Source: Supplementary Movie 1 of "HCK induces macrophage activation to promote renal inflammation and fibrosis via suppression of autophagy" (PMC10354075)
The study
The authors ask what HCK, a SRC family kinase, does in macrophages, using mouse bone marrow-derived macrophages (BMDMs) that are wild type, HCK knockout or treated with the inhibitor dasatinib.

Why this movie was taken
It is one of four wild-type control movies (1-4) in a 3D random migration assay; movies 5-8 are knockout and 9-12 inhibitor-treated. BMDMs were suspended in Matrigel in a glass-bottom chamber. Z stacks (30 µm steps, 1500-2000 µm above the glass) were taken every 3 min for 10 h and projected. The first 15 images were removed before tracking, which fits the 185 frames here. Single panel, 8-bit, thresholded: dark specks on white. ImageJ TrackMate overlay: each magenta circle marks one detected cell; coloured lines are cell tracks, apparently drawn whole in both the first and last frames. Line colours do not appear to report a marker. No clock or scale bar is printed.

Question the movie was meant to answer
How do wild-type BMDMs move within a 3D matrix, and at what velocity?

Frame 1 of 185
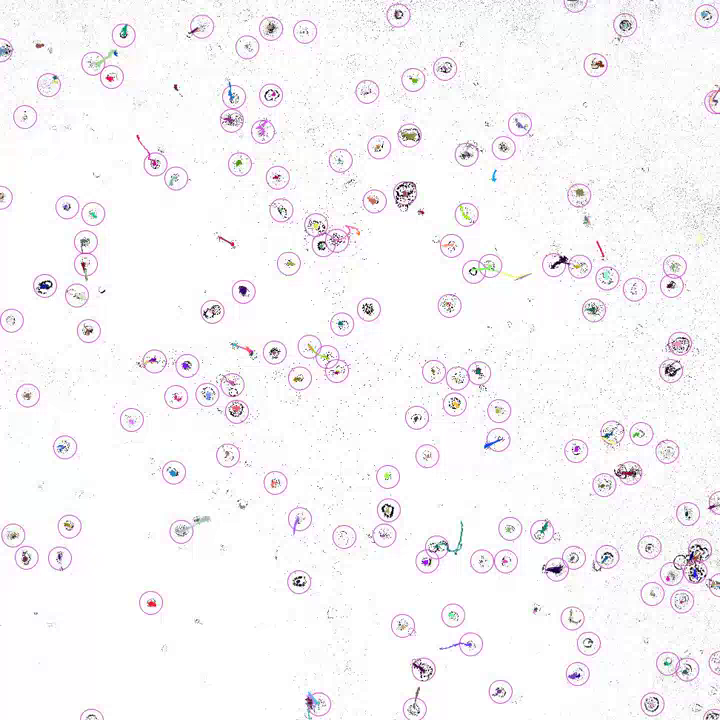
Wild-type bone marrow-derived macrophages are suspended singly or in small clumps in Matrigel, a dense laminin and collagen IV gel, with no imposed chemoattractant gradient, so any movement comes from the cells' own motility. To advance, a macrophage must extend actin-rich protrusions, grip the matrix through integrins, and either squeeze through gaps or open a path. In other work, macrophages in Matrigel often move slowly in a protease-dependent mesenchymal mode, and HCK supports the podosome structures used for it. These cells have HCK intact and set the baseline speed for comparison with knockout and dasatinib-treated cells.

About 45 minutes of recording have been trimmed, and the macrophages are now scattered through the gel. Many appear as compact, roughly round rings or speckled patches, with no clear long protrusions, although thresholding could erase thin ones. A few larger outlines are probably clumps or overlapping cells at different depths.

The tracks seem to be drawn whole already, so they preview the 10 hours rather than show past movement. Most are tight knots within about a cell's width, while a minority extend several cell widths, suggesting that many cells will stay local and a few will travel. Movement in depth is lost in the projection.

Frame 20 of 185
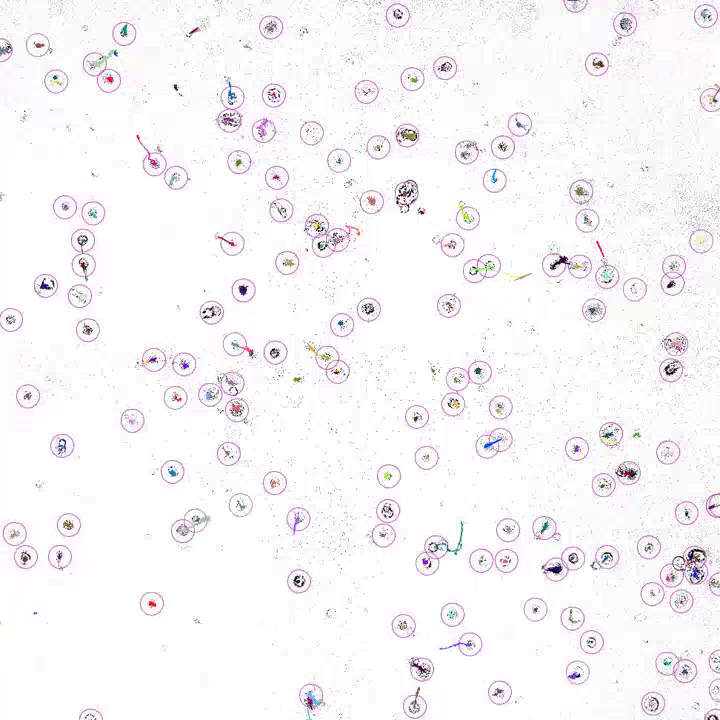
Over about 57 minutes, most wild-type macrophages stay where they are, shifting by only a small fraction of a cell width. Cells on several of the longest tracks, including the hooked track in the lower half, still sit near one end, so their main displacement has yet to come. The clearest possible exception is a cell at the bottom edge, which shifts by a modest part of its width.

Survival and motility machinery cannot be judged from position alone. These cells may be probing the gel with protrusions too thin to survive thresholding, or building adhesions and loosening matrix before they can advance. Such a slow start would fit mesenchymal migration, but quiescence or movement in depth would look similar here. Changing outlines could reflect membrane activity or focus. Circles that come and go, including paired ones along one short track, reflect unstable detection rather than cells arriving, dying or dividing.

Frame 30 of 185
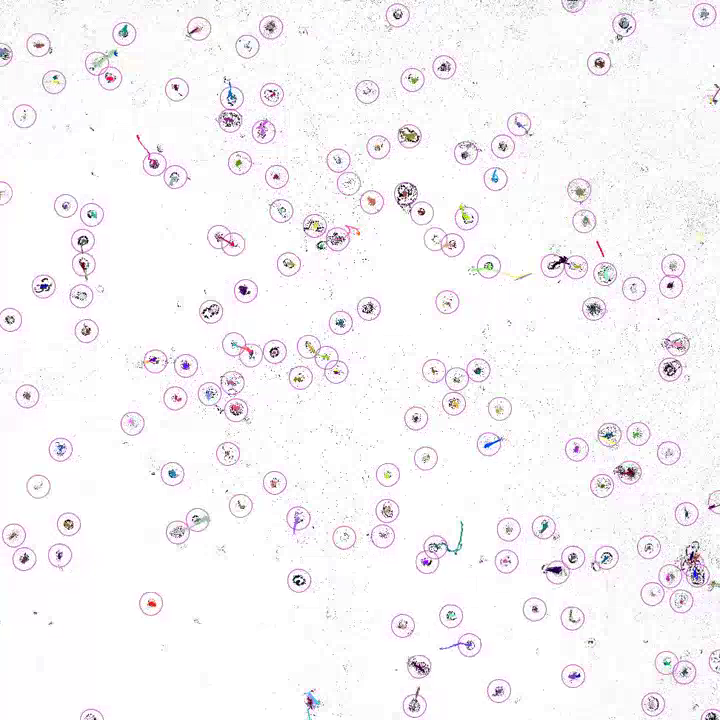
Over these 30 minutes the wild-type macrophages remain largely confined. Most keep their places to within a small fraction of a cell width, and the cells on the hooked track and on the long track below it have barely advanced. A few, including one near the bottom right, end about a quarter of a cell width away, too little to separate directed crawling from a shape change that shifts the detected centre.

The crowded group at the lower right changes outline more clearly, its rounded, ring-like forms giving way to a narrower, irregular mass. These cells may be reshaping or sliding past one another, but the outline fluctuates and cells overlap in depth, so this is not evidence of travel.

Nearly 90 minutes in, persistent stasis suggests that the dense gel limits net movement, probably because adhesion and protrusion are not yet coupled to opening a path. Inactive cells would look the same, so the cause remains unresolved.

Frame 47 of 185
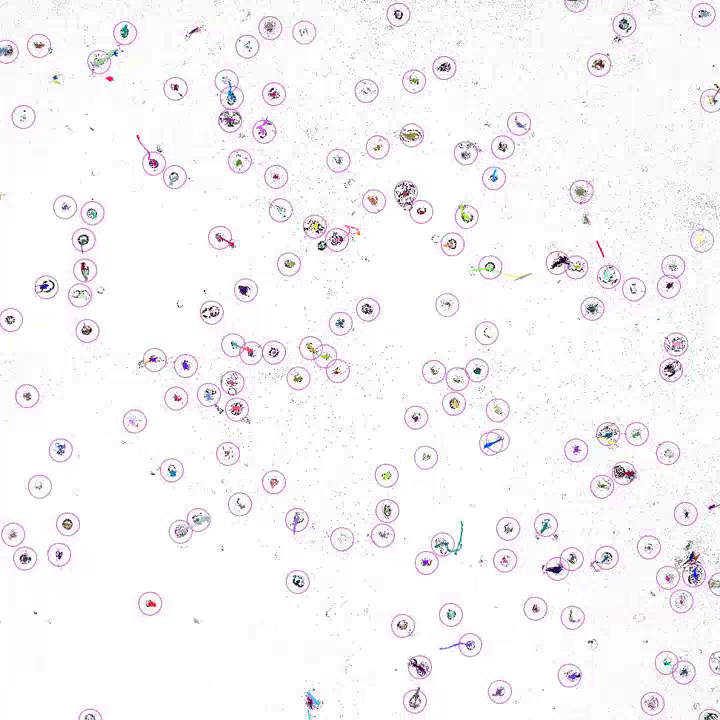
Wild-type macrophages remain mostly confined over these 51 minutes, but the cell on the hooked track now gives the clearest hint of advance. It holds its place for most of the interval, then moves late by about a third of a cell width toward the rest of its path. This pause-then-step pattern would fit a cell that must grip the matrix and loosen or open a gap before contraction pulls its body forward. A shape change that shifts its detected centre could look similar, so the move needs to persist.

The cell on the long track below it barely moves. In the right half, one macrophage outline broadens into two adjoining lobes and its centre shifts slightly, which could reflect a protrusion or two overlapping cells rather than migration. The doubled circle on a single short track is not evidence of division. Such uneven behaviour suggests that cells differ in when they become mobile, though what triggers it is not visible.

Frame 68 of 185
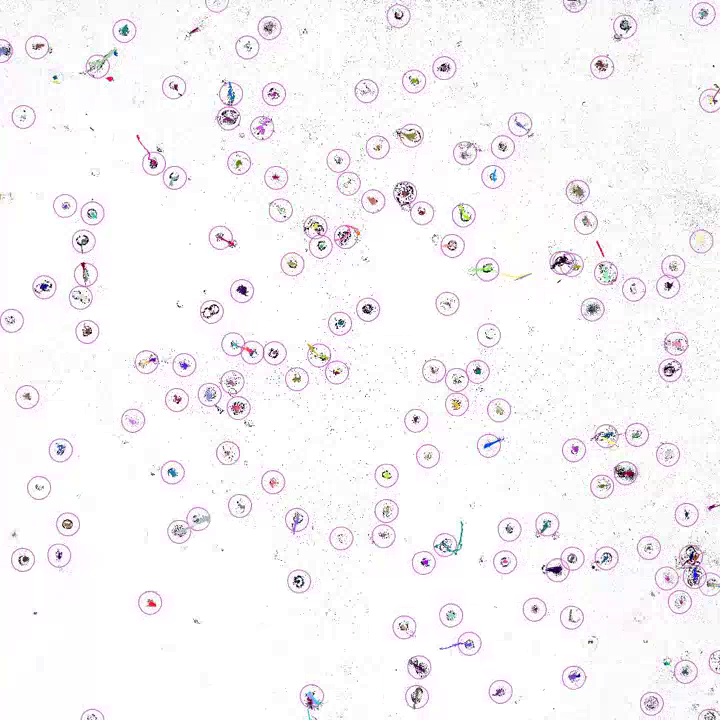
Most wild-type macrophages remain confined over these 63 minutes, but a few now make small, sustained shifts. The clearest is a cell just left of the field's upper centre, beside two close neighbours. It creeps by roughly half a cell width toward the open end of its track, without stepping back. Such gradual progress fits repeated cycles of protrusion, integrin grip and contraction as the cell widens a path, although neither adhesions nor matrix degradation is visible here.

The cell on the hooked track keeps its earlier step and gains slightly more, so that move now looks less like a passing shape change. It has not entered a fast run, and the cell on the long track below it still barely moves.

Two neighbouring detections left of centre become one over a continuous, irregular outline; this probably reflects overlapping or reshaping cell material, and does not establish fusion. Mobility is emerging cell by cell, as expected without an imposed gradient.

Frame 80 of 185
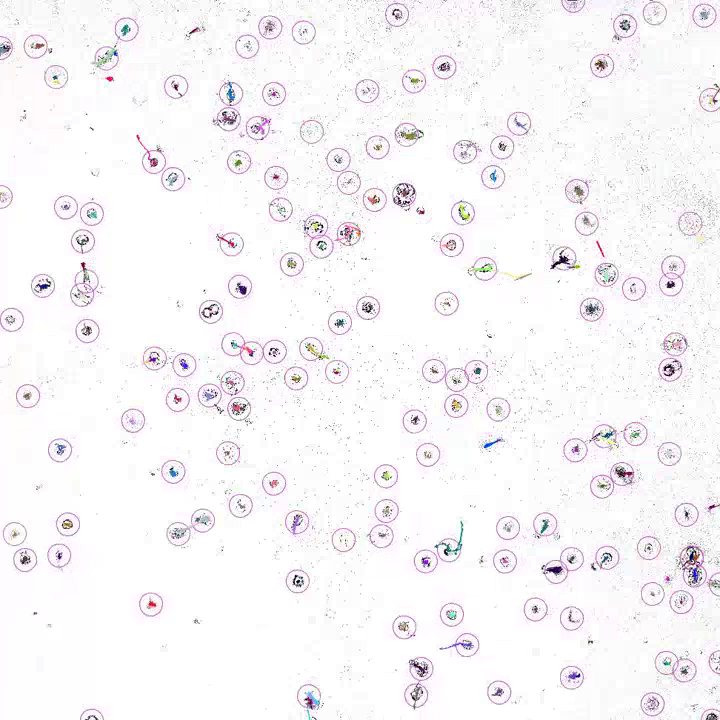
Wild-type macrophages still differ sharply in motility over these 36 minutes: most hold their places while a few creep. The hooked-track cell gains about a third of a tracking-circle width, strengthening the case for true translocation, while the long-track cell below it barely moves. These small net advances fit repeated protrusion, integrin grip and rear retraction, probably limited by how quickly each cell passes through the gel.

Just left of the field's centre, the outline that recently joined two detections shifts toward one end by roughly a third of a circle width, with some back-and-forth, and its other end thins out. One stretched cell pulling in its rear would do this, although two overlapping cells could look similar.

Right of centre, a previously round, ring-like macrophage becomes oval along the line of its track while moving only slightly, as expected if it is starting to polarise. Farther right, a thin process appears beside a pair of overlapping cells and could be a probing protrusion. The dark, branched shape beneath it is a drawn track, so it says nothing about cell form, and the pair's merging detections reveal neither fusion nor division.

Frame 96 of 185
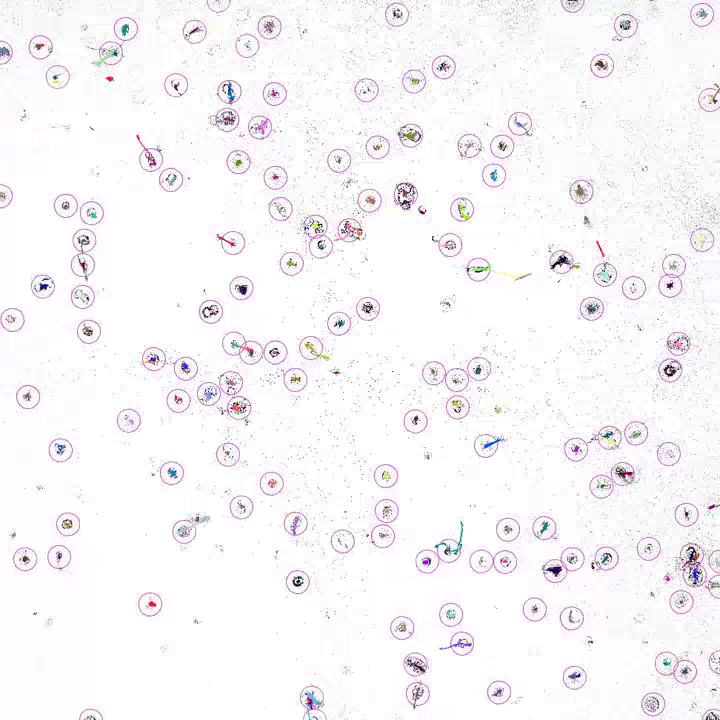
Wild-type macrophages continue to start and stop independently over these 48 minutes, with most still held close to their earlier positions. The long-track cell low in the field, almost stationary until now, ends about a quarter of its tracking-circle width along its path, while the hooked-track cell above it nearly stalls. Because one cell advances as its near neighbour pauses, local matrix or each cell's own polarity and adhesion state probably sets the timing, rather than a signal shared across the gel.

A cell right of the field's centre creeps by a similar amount, in small steps in one direction, while its oval body is drawn out along that path to nearly twice its early length. A cell in the upper left, rounded for most of the recording, also ends drawn out toward the open end of its track, though it has barely moved. In other work, macrophages in low-porosity matrices migrate with an elongated, protease-dependent mesenchymal form, whereas rounded forms squeeze through porous gels (PMC4594015). The elongation here fits the first mode, but proteolysis is not reported.

Several faint cells lose their detection circles while specks remain at their sites, so this is not evidence of death or departure.

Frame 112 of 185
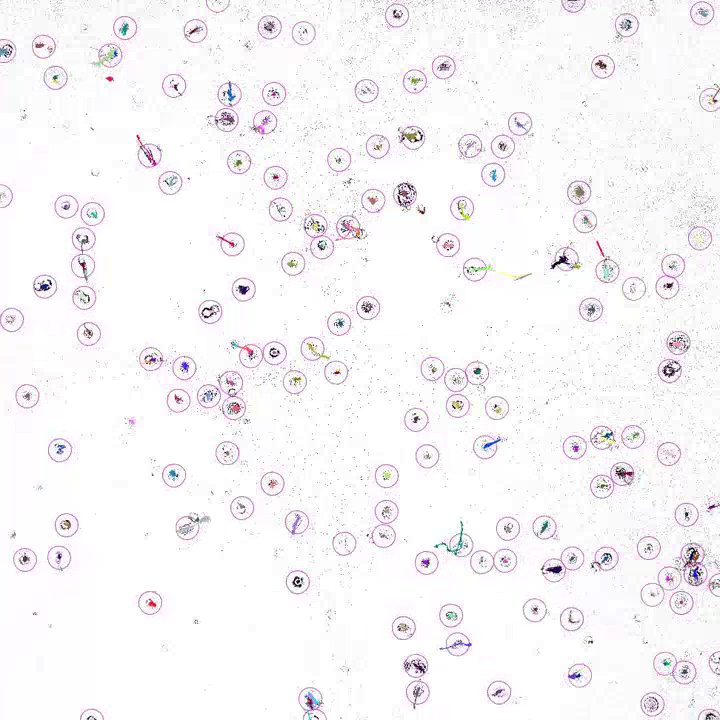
The wild-type macrophage on the hooked track resumes travelling over these 48 minutes, gaining about half a tracking-circle width and reaching the bend onto the track's long arm. Its move after the earlier stall supports intermittent migration, in which a cell pauses and then advances again. The bend suggests it is now reorienting, probably by stabilising a new protrusion where the matrix yields more easily, although neither the actin front nor the gel structure is visible.

The upper-left cell stretches into a clear spindle along its track while its centre advances only about a fifth of a circle width, so it probably extends and grips ahead before its rear follows. Its shape prepares for travel more than it yet delivers it.

In the lower left, a speckled cell leaves its site, moves by more than half a circle width beside a small dark object that stays put, and returns most of the way within about half an hour. Its first site empties and then refills, so the body itself went and came back; a forward grip that failed could explain this. The long-track cell creeps only slightly, and most cells hold their places.

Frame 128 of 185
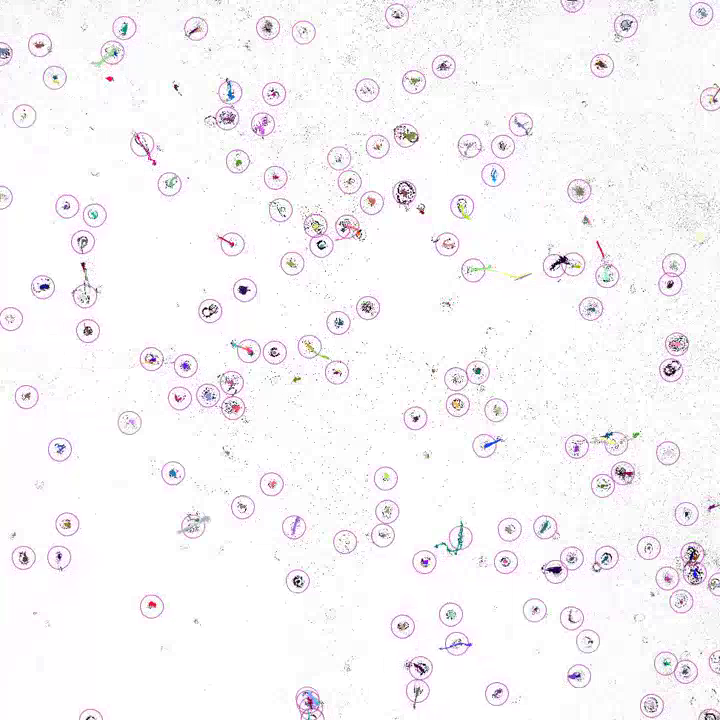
The wild-type macrophage on the hooked track has turned and is now heading up the track's long arm, gaining roughly a third of its circle width over these 48 minutes. Advancing past the bend supports the earlier idea that it was reorienting. It probably formed a new front and adhesions, then contracted toward them, although the gel's local structure could also have steered it.

The spindle-shaped cell in the upper left makes the larger advance, about half a circle width along a nearly straight path. Having lengthened first, it now carries its centre forward while staying stretched, as expected if front grip has become secure enough for the rear to be pulled along. The two cells show different persistence without an imposed gradient: one holds its polarity while the other redirects it. The neighbour on the long track below barely moves, as do most cells, so motility remains intermittent and local.

The lower-left cell settles briefly near its original site and ends the interval edging forward again in the same direction as before. A repeated attempt along one line suggests lasting polarity or an easier path there, but its grip has not yet held.

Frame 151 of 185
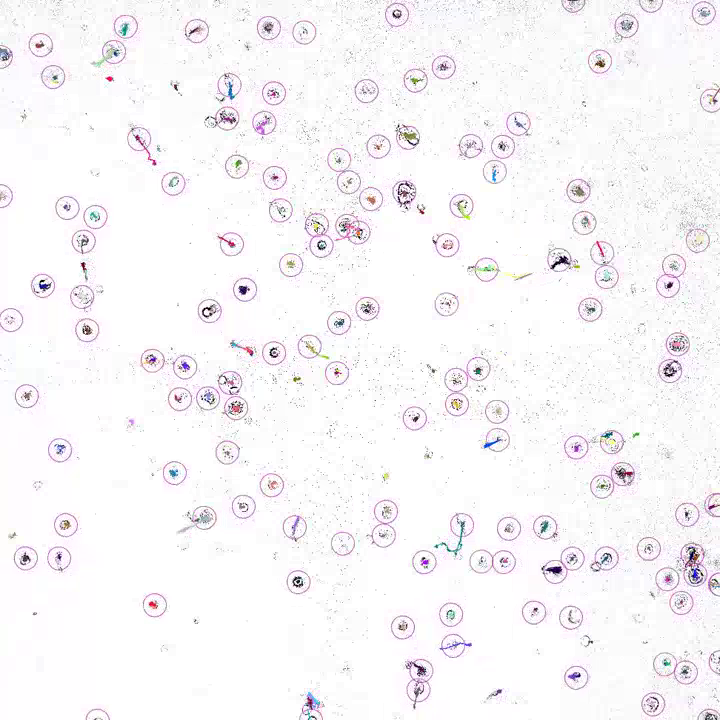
The wild-type macrophage on the hooked track sustains its new direction, advancing about half a tracking-circle width up the long arm, then nearly stalling over roughly the last 24 of these 69 minutes. Its polarity therefore outlasted the turn; the stall could mean lost traction, a tighter patch of gel or movement in depth.

The lower-left cell's renewed attempt succeeds. Its speckled body steps forward by a similar distance, mostly in the first 12 minutes, and stays there while its old site remains empty. Lasting forward grip followed by rear retraction would explain this.

Right of centre, the cell that had crept toward a rounded neighbour now appears to turn back: after resting beside that neighbour, a thin, elongated body heads away, retreats partly, and ends about half a circle width along. A rounded outline stays behind, so the same cell probably reversed its polarity, although the overlapping cells could have exchanged identities. Farther right, a faint body separates from a rounded macrophage and moves slowly away, perhaps a second cell leaving a shared site.

The upper-left migrant continues more slowly, while most neighbours stay confined. Without an imposed gradient, motility remains a minority, stop-and-start behaviour.

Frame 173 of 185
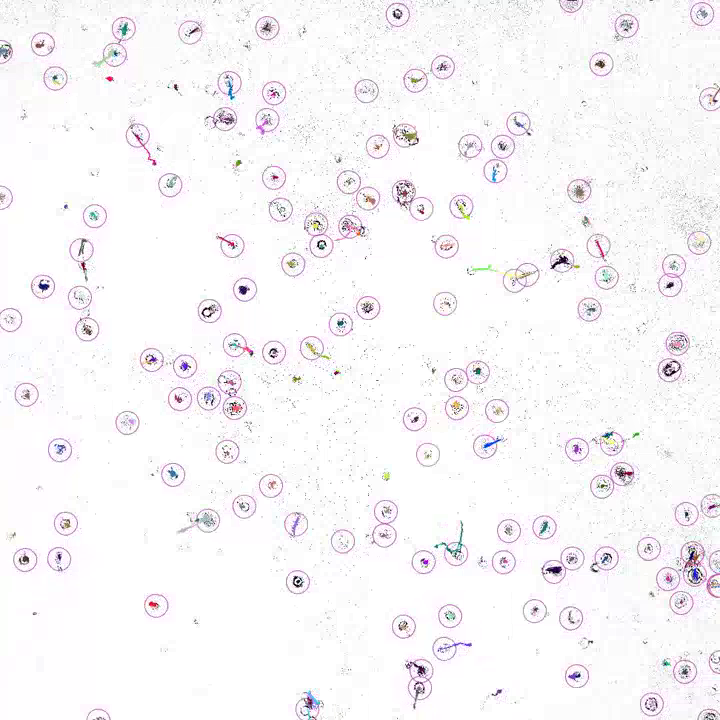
Right of centre, a thin, elongated wild-type macrophage makes one of the fastest runs so far, travelling well over a circle width away from its rounded neighbour. It covers nearly one circle width in about 24 minutes, pauses, and ends so stretched that two detections sit along its body. Its trailing end clears the starting site, so the rear followed the front, although part of the advance is extension. The run passes through several separately drawn tracks, so lost or doubled detections have broken up a path that probably belongs to one cell.

The macrophage on the hooked track reverses: it slips slightly back down the long arm, covers most of a tracking-circle width in about 12 minutes, then holds near the bend for the last half hour. Its body stretches along the arm just before the far end empties. Such a rapid return along its own path fits a front losing grip and cortical tension pulling the body back, perhaps through a channel already opened. Faint material beyond the bend was present before it arrived, so a second cell may share that site.

The long-track cell gains about a third of a circle width. Most others stay confined, so wild-type motility combines slow creeping, brief faster displacements and reversals.

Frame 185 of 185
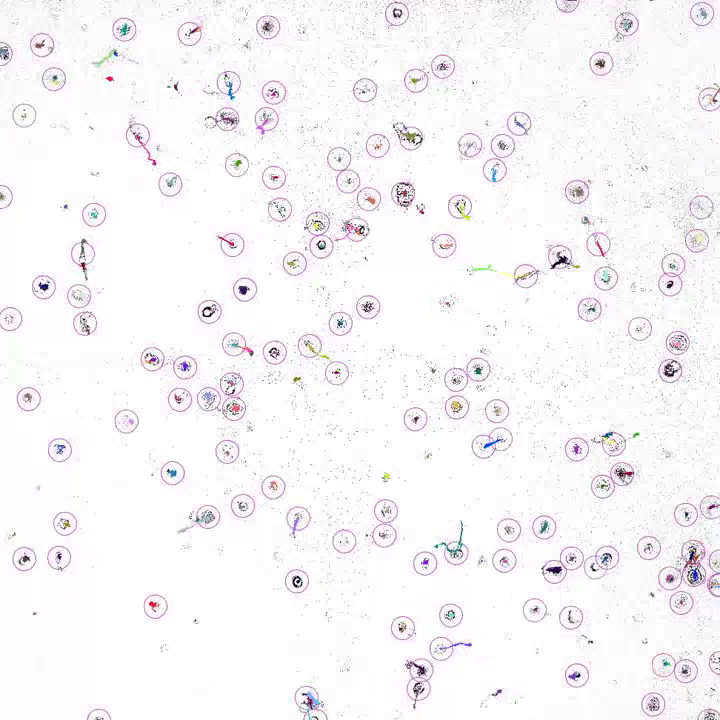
Wild-type macrophages end the recording much as they spent it, with most held in place by the gel and a few creeping. Over these 36 minutes the hooked-track cell stays near its bend, so its rapid return brings no new run, while the long-track cell below gains only about a sixth of a circle width. Slow progress in some cells and pauses in others still fit limits set by local grip and matrix.

Right of centre, the elongated macrophage halts its run but stays stretched while its detected centre shuttles along its body, sometimes doubling. It may be held between adhesions at both ends without fully retracting its rear, though two aligned cells could look similar. The shuttling is a change in what is detected along one thin outline and does not show new travel.

Over about nine hours, this movie shows low, uneven, intermittent motility with few long excursions. Projection hides depth movement, and centre jitter can add false speed to stationary cells. Whether this movement requires HCK can be judged only against the knockout and dasatinib movies.

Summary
Wild-type macrophages in Matrigel are embedded in a dense matrix and must coordinate protrusion, grip and contraction while squeezing through it or opening a path; none of this machinery is labelled here. Over about 9.2 h most cells stayed within roughly a cell width of where they started. A minority moved at different times, as expected without an imposed gradient. The hooked-track cell stepped at about 2.3 h, paused, reached its bend by about 5.6 h, climbed the long arm, then by about 8 h returned to near the bend. A lower neighbour stayed put for about 3 h, then crept to about 1.3 circle widths. An upper-left cell changed from round to spindle-shaped from about 4.5 h and travelled about 1.4 circle widths in all, fastest between about 5.5 and 6.7 h. A cell right of centre also elongated, crept one way, then apparently turned and from about 6.7 h ran about two circle widths the other way. A lower-left cell moved out, came back, and moved out again at about 6.5 h, this time leaving its old site empty.

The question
The movie answers this partly. Wild-type BMDMs move slowly and intermittently, with most confined and a few creeping, pausing, turning or reversing. Frames 1, 47, 96, 128 and 185 show this best, with frames 112, 151 and 173 covering the turns and returns. The upper-left cell's net rate is about 0.15 circle widths per hour, and the typical cell's only about 0.04, part of which is jitter. The right-of-centre cell briefly covered nearly one circle width in about 24 minutes. Velocity in micrometres cannot be read without a scale, and projection hides movement in depth. Doubled or lost detections can inflate or break tracks; the right-of-centre run is drawn as several separate tracks. Elongated travelling cells fit the mesenchymal mode described in low-porosity matrices (PMC4594015), but protease use is not shown. HCK dependence needs the knockout and dasatinib movies.

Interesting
First, the hooked cell turned, advanced, then returned to its bend (frames 112-185). It may have reused a channel it had opened, or lost front grip and recoiled. I am confident of the return and unsure of the cause. Fluorescent matrix and an actin reporter would separate these.

Second, the upper-left cell lengthened along its future path before most of its travel (frames 88-134), and the right-of-centre cell also stretched as it began to creep. Elongation may mark the moment a cell gains a stable front, or may be imposed by a narrow path in the gel. I am fairly confident of the order in the upper-left cell, but not of the cause. Protease inhibitors, a degradation reporter and looser gels would test it.

Third, the right-of-centre cell met a rounded neighbour, then a thin cell ran the opposite way (frames 96-173). Contact could have repolarised it, or it may have turned by chance and gone back along its own path. The neighbour could also be the one that left. My confidence in the run is high and in the cell's identity moderate. Nuclear labels with finer z steps would settle which cell moved, and an actin reporter would show whether the front switched ends on contact.

